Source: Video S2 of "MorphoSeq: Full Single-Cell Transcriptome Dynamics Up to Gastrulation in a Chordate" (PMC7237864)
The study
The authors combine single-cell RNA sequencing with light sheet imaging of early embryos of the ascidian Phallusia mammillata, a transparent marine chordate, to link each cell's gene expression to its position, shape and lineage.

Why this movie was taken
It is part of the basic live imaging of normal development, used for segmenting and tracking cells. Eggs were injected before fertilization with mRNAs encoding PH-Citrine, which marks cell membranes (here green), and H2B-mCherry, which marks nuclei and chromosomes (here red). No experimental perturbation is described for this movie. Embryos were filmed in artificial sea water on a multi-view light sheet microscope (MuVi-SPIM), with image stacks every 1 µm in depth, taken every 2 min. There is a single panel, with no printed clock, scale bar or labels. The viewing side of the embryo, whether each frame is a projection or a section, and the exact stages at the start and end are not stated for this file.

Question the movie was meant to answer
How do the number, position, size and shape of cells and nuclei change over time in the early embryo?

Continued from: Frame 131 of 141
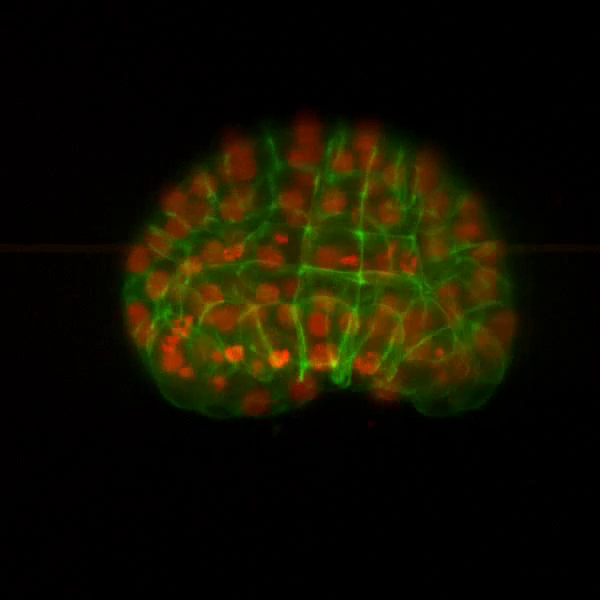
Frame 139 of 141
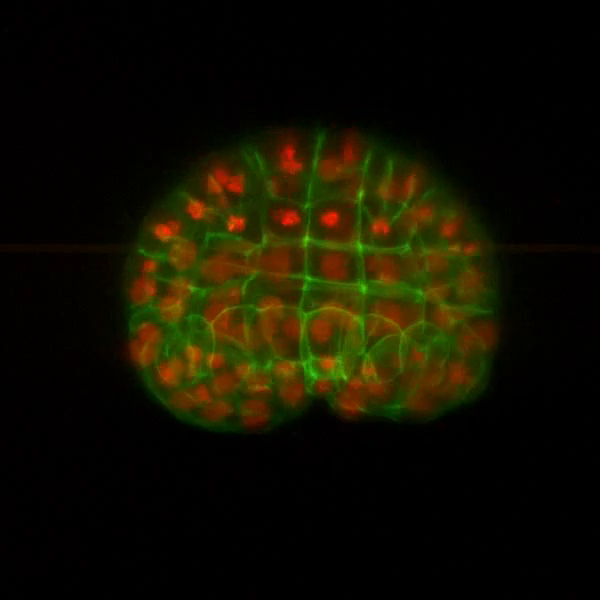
The embryo is closing the lips of its gastrulation fold while mitosis passes from the vegetal flanks to the animal cells. The middle row separates its chromatin first, within about 2 min, and rebuilds round nuclei. The remaining flank cells follow in anaphase about 6-10 min into the interval, and the cell beside the fold divides last, as H2B-mCherry clumps give way to small daughter masses. Animal cells then condense, left side first and the midline pair 2-4 min later. That is about 50 min after their previous entry, so their cycle length has hardly changed. A transverse row of recently divided interphase cells now separates the two mitotic territories.

The broad depression narrows to a notch: its mouth halves in width, to about 8% of the embryo's width, within the first 4 min, before most of the remaining flank cells divide. Many nuclei lie across its former mouth, which supports my earlier suggestion that the lips are enclosing the endoderm. Lip cells probably advance as the endoderm sinks, and their divisions may help later by adding smaller, rearrangeable cells. Some of the narrowing coincides with an embryo roll, so its rate is uncertain.

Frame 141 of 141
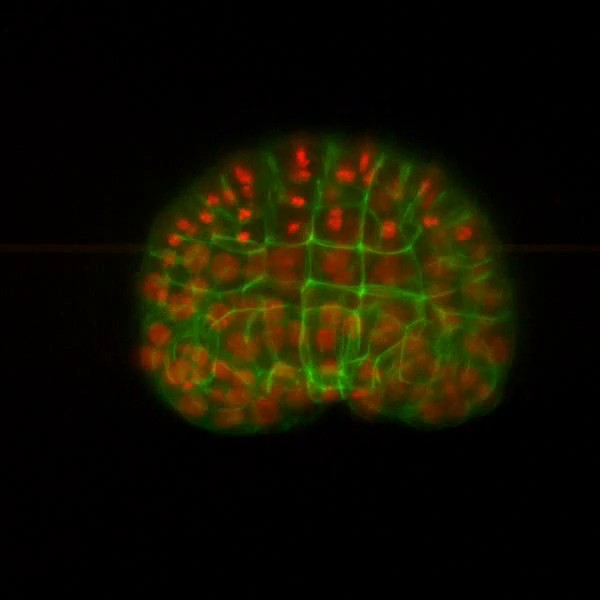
The animal cells are now separating their chromosomes, bringing the embryo to the edge of another rise in cell number as the movie ends. The left midline cell splits its H2B-mCherry clump within about 2 min and the masses move well apart in the next 2. Its left neighbour elongates its chromatin, then splits it, and paired masses appear farther left, while the right midline cell is only starting to split and other right-hand cells stay compact. Anaphase therefore does not simply repeat the order of condensation, in which the midline lagged.

The clear pairs separate roughly along the midline or the curved outer surface, so both daughters probably stay in the surface layer, as expected of an epithelium. I see no convincing PH-Citrine partition between them, so cytokinesis is not established.

The recently divided row and most vegetal cells keep rounded interphase nuclei. The fold remains a notch beneath closely packed membranes. Its inner arcs look flatter, but the embryo is still rolling, so further invagination cannot be claimed.

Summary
The embryo partitions one egg's cytoplasm into many smaller cells, using division timing and changing cell contacts to build a bilaterally organised gastrula. Times assume 2 min per distinct image; about one frame in eleven repeats the one before, so the movie spans about 248 min.
- 0-62 min: Cleavages are nearly synchronous, from four cells to eight and about 16. Blastomeres bulge apart at division, then flatten together, probably as cortical tension rises and falls.
- By 96 min: One half, probably vegetal, has divided about 16 min ahead of the other. The animal half follows by about 108 min, giving roughly 32 cells.
- 118-156 min: The vegetal half and then the animal half divide again, through about 44 cells to near 64.
- 166-186 min: Only some vegetal cells divide, and the embryo flattens along its animal–vegetal axis.
- 188-214 min: The animal half divides while the vegetal surface flattens, dips (about 200 min) and becomes a concavity, beginning gastrulation.
- 214-248 min: The depression deepens until about 222 min, central vegetal cells appear to shorten, and its mouth narrows to a notch. Division passes from the vegetal flanks to animal cells, which are in anaphase at the end.

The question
The movie answers this partly. Cell number clearly rises: four large blastomeres in frame 1, eight nuclei in 19, many smaller cells by 65 and over 100 probably by the end, judged partly from known stages. Nuclei become smaller overall through successive divisions, but also swell in each interphase and condense at mitosis (81, 141). Their positions change from a few scattered nuclei to ordered rows, many near the embryo surface (105, 141). Cells go from rounded to flattened contacts, then to tall vegetal cells (105) that fold inward (122-141). Overlap in depth, embryo roll and very faint early H2B-mCherry prevent exact late counts, volumes or tracking; segmented three-dimensional stacks would be needed.

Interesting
1. Mitotic cells indent interphase neighbours. The boundary bows toward whichever half is not dividing, in four alternating rounds (frames 53, 61, 76 and 88), and straightens afterward. Ascidian cells are known to stiffen at division (PMC7966737), so staggered division could alter contact areas used for signalling. Moderately confident, given roll. Test by measuring contact area in segmented stacks after delaying mitosis in one half.
2. Vegetal cycles lengthen toward the animal one. Vegetal entries are spaced about 38, 42, 48 and 52 min; animal entries stay near 48-52 min. The offset is therefore created mainly in the 16-cell cycle and then held near 20 min. Inhibiting Wee1 shortens the slow animal cycle at 16 cells, and zygotic Wee1 appears in endoderm from the late 32-cell stage (PMC5319837), so rising Wee1 is one possible cause, though a guess here. Moderately confident in the timing, from one embryo and unassigned lineages. Test by lineage tracking with Wee1 inhibited or transcription blocked.
3. The fold forms while most nearby vegetal nuclei are in interphase. Its mouth then narrows quickly as flank cells condense, with many of their divisions following. Invagination may start without vegetal mitotic rounding, while division may aid later closure. Fairly confident in the order, less in any role. Test by blocking mitosis just before closure, and separately inhibiting myosin.

